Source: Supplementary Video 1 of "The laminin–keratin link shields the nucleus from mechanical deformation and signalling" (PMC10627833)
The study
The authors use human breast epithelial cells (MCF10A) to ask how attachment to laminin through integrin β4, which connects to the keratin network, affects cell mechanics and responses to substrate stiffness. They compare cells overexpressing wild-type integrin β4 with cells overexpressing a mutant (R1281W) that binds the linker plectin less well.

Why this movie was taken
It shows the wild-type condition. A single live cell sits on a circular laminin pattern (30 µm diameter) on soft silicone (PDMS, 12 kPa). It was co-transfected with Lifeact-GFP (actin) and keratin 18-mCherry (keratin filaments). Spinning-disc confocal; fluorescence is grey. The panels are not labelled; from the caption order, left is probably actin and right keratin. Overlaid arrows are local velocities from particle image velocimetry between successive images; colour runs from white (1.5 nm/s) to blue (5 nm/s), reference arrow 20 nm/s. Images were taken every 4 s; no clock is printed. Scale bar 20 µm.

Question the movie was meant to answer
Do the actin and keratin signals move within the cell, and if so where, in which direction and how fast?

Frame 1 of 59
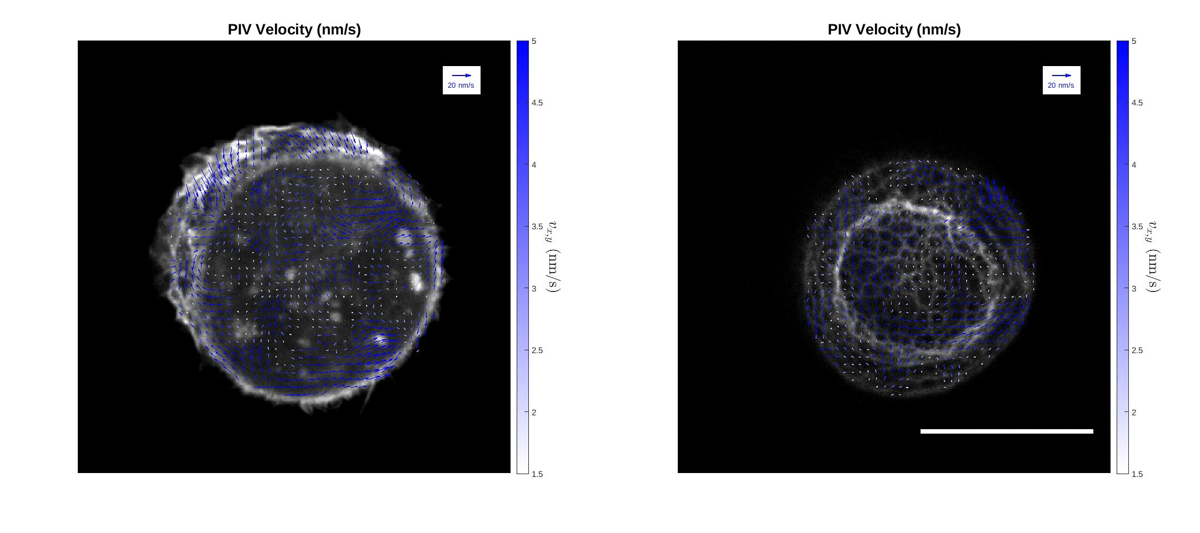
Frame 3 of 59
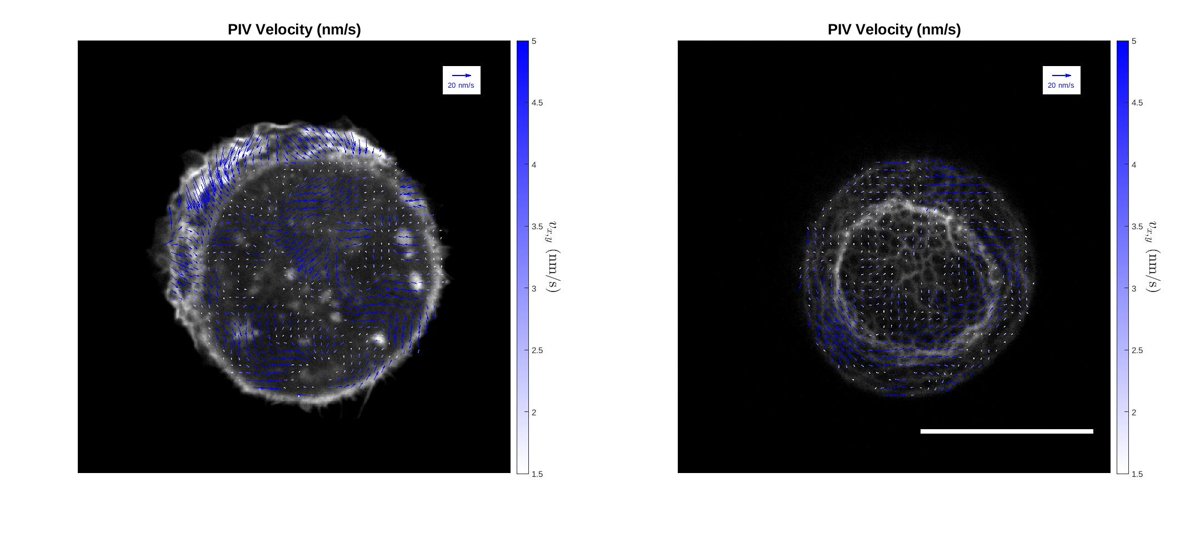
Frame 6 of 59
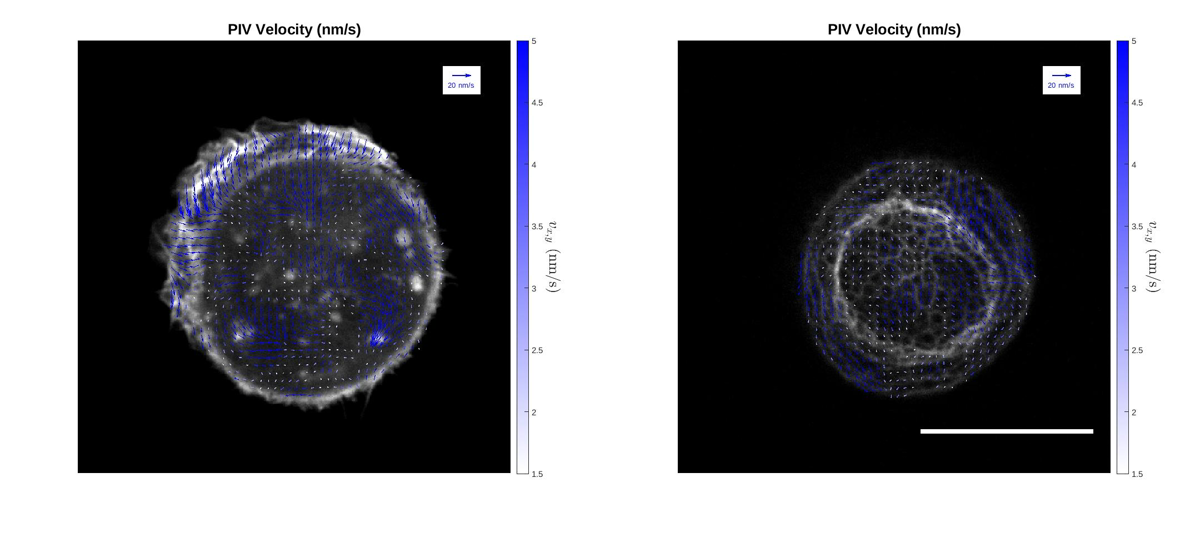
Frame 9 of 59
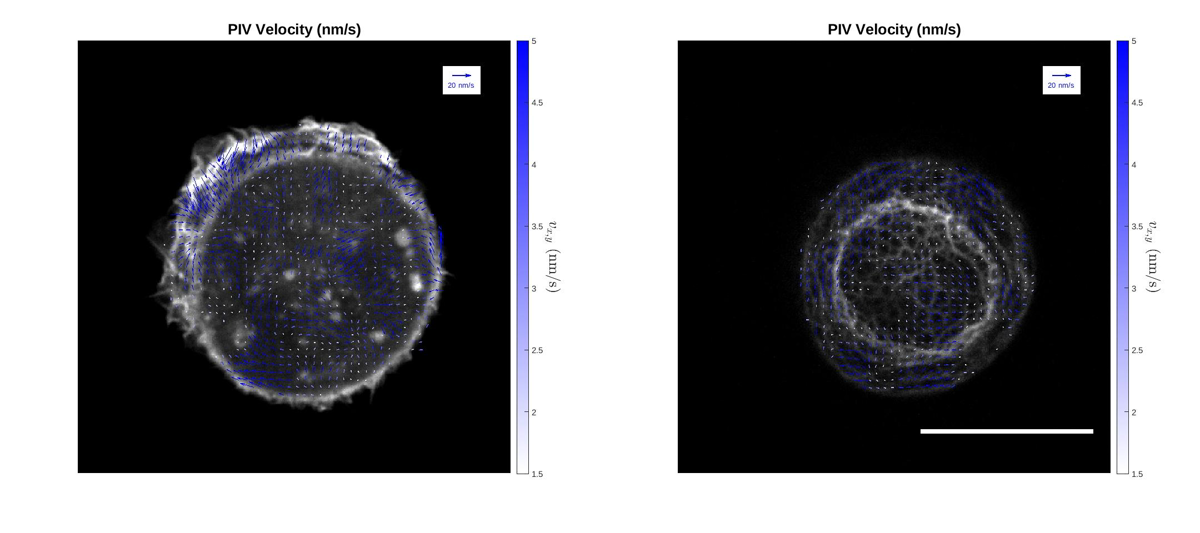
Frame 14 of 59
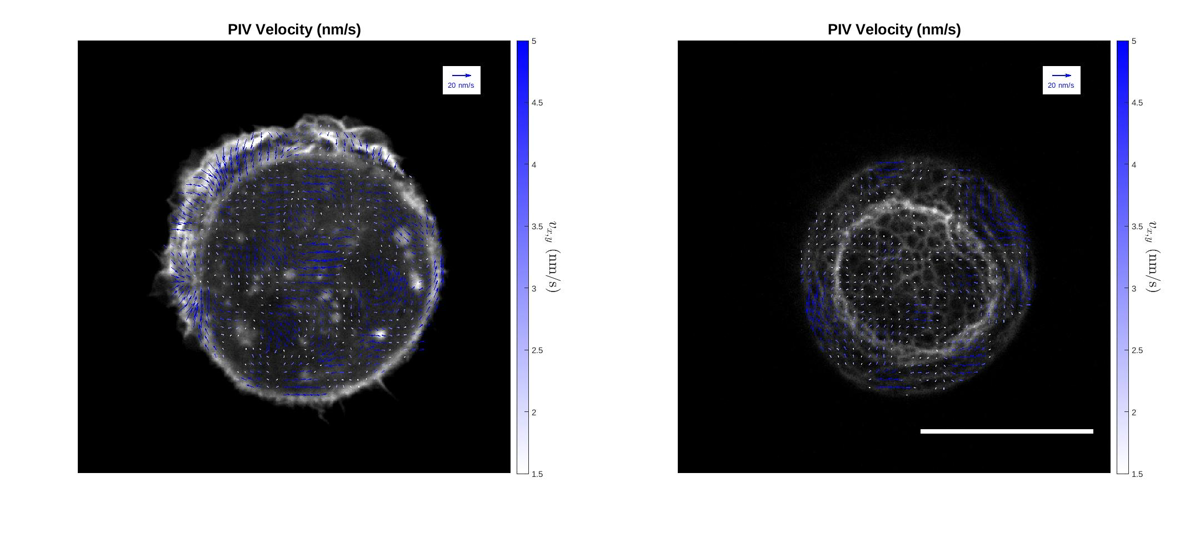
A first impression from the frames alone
The outer keratin web and the inner actin border shift together while the central mesh stays put. Seen: over nearly 4 min the outer web moves about 0.7 µm and the adjacent ring 0.3–0.5 µm, matching the displacement of the inner actin border, while the central mesh hardly moves and the opposite web shifts only 0.1–0.3 µm in the same overall direction. The displacement levels off late. The graded values mean the network is being strained and is not only translating. Inference: the actin border may pull or push keratin through a coupling that PIV at 4 s intervals cannot detect, or the nucleus and cell body may be shifting.

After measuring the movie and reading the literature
Keratin rim shifts outward with the actin border
In one breast epithelial cell on a round laminin island, the outer keratin web beside the ruffling edge crept outward by about half a micrometre in three minutes, together with the inner edge of the actin rim, while the keratin mesh in the middle moved only about a tenth of a micrometre.

What is missing comes first. There is one wild-type cell, no nuclear label, no visible pattern edge and no perturbation. The cause of the motion is therefore untested; only the motion itself can be judged.

The motion is there. With the arrows masked and 28 s bins averaged, filament texture was tracked over 196 s. Next to the ruffles the outer keratin web moved 0.50-0.55 µm, the ring about 0.3 µm and the mesh about 0.1-0.16 µm. The opposite web moved 0.2-0.3 µm. Noise was about 0.02 µm and synthetic shifts were recovered. At the top and upper left the motion levelled off near 140 s.

A single translation cannot explain it. When the best one is removed, the upper-left web still moves out by 0.44 µm and the bottom by nothing. So the keratin network is deformed, although a uniform stretch describes it poorly. How still the mesh is depends on the reference chosen.

The inner actin border moved out on the ruffling side and mostly in elsewhere. The keratin edge followed at two-thirds of its amplitude, r = 0.94. With translation and ellipse terms removed r is still 0.69, and the true alignment beats all other rotations. Exceptions are 165°, where keratin barely followed, and the lower left, where it moved sideways.

The simplest account is that the cell slowly changes shape or position and the peripheral keratin goes with its cortex. Translation of the cell body may be a large part. That actin pulls keratin through a particular linker remains the first reader's inference. The remark that PIV at 4 s cannot detect the motion is not supported: averaged 4 s pairs give 1.9-2.0 nm/s outward. Directions read from the drawn arrows pointed inward instead, but that reading failed its control and is unresolved.

In the one R1281W cell, keratin motion was also non-uniform, without a still centre. Arrows hide its actin rim, so the match was not tested and no genotype claim is made.

The paper reports angle-averaged inward keratin flow over 12 wild-type cells and an axisymmetric model in which actin drags keratin. It does not mention outward sectors. Angle-averaged, this cell's outer web moved about 1 nm/s outward, which one cell cannot turn into a contradiction. Coupled keratin and actin flow is published, in the cell frame and inward (PMC7067805). What remains new is one case of outward, lab-frame, one-sided motion.

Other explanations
1. Stage drift. Cannot be the sole cause: upper-left +0.44 µm and bottom 0.00 remain after the best translation is removed. A shared offset near 0.1 µm is possible, since mesh (-0.10,-0.05) and actin interior (-0.12,-0.09) agree. No usable fixed fiducials: the background peak at zero shift has sd 0.1 grey level and may be camera or compression pattern. Sole cause under 3%.
2. Whole-cell translation over the substrate with a lagging centre. First harmonic about 0.5 µm actin, 0.37 µm keratin, so a large part of the rim motion; cannot be told from local extension without the pattern edge. A contributor at least, 50%.
3. Focus drift through a domed cell. Predicts the same radial sign on all sides; signs are opposite here and the edge mean is +0.02 µm keratin. The web patch mean is +0.15 to +0.18 µm outward, so a small part cannot be excluded. Main cause 8%.
4. Ruffle brightness, edge threshold or bleed-through. The keratin result rests on filament texture, NCC 0.8-0.9; but the rim comparison uses thresholds in both channels. Main cause under 5%.
5. Keratin assembly at the edge. Would not preserve texture over 196 s; may add. Main cause under 5%.

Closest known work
Nearest, PMC7067805 (passages read): in migrating keratinocytes local speed and direction of keratin and actin flow are very similar, keratin lagging. Same: coupled motion. Differs: measured in the cell frame after registration, and inward. Left as new: a lab-frame, outward, one-sided displacement of the web with the actin border on a pattern.
PMC3459943 (passages read): K18 with actin after EGF; new ruffles and lamellipodia lack keratin, older lamella is positive, with filaments nucleated at focal adhesions. No displacement map in the passages read.
PMC4805305 (passages read): actin-dependent inward keratin transport, plectin a possible link.
Search abstracts only, not opened: PMC7924876, PMC9131083, PMC13558057.

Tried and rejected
Mean direction from drawn arrows: gave INWARD keratin means at the rim, against my reading; set aside because neighbouring arrows spill in, long arrows are dropped and the actin ruffle control did not show inward flow. It is unresolved, not a refutation of the paper's PIV.
R1281W actin rim: hidden by arrows, no valid correlation.
My first draft said R1281W keratin moved 'as a body'; a check shows a non-uniform field, so this is withdrawn.
Background fiducials for drift: uninformative. First affine fit failed on missing values; redone in a check.

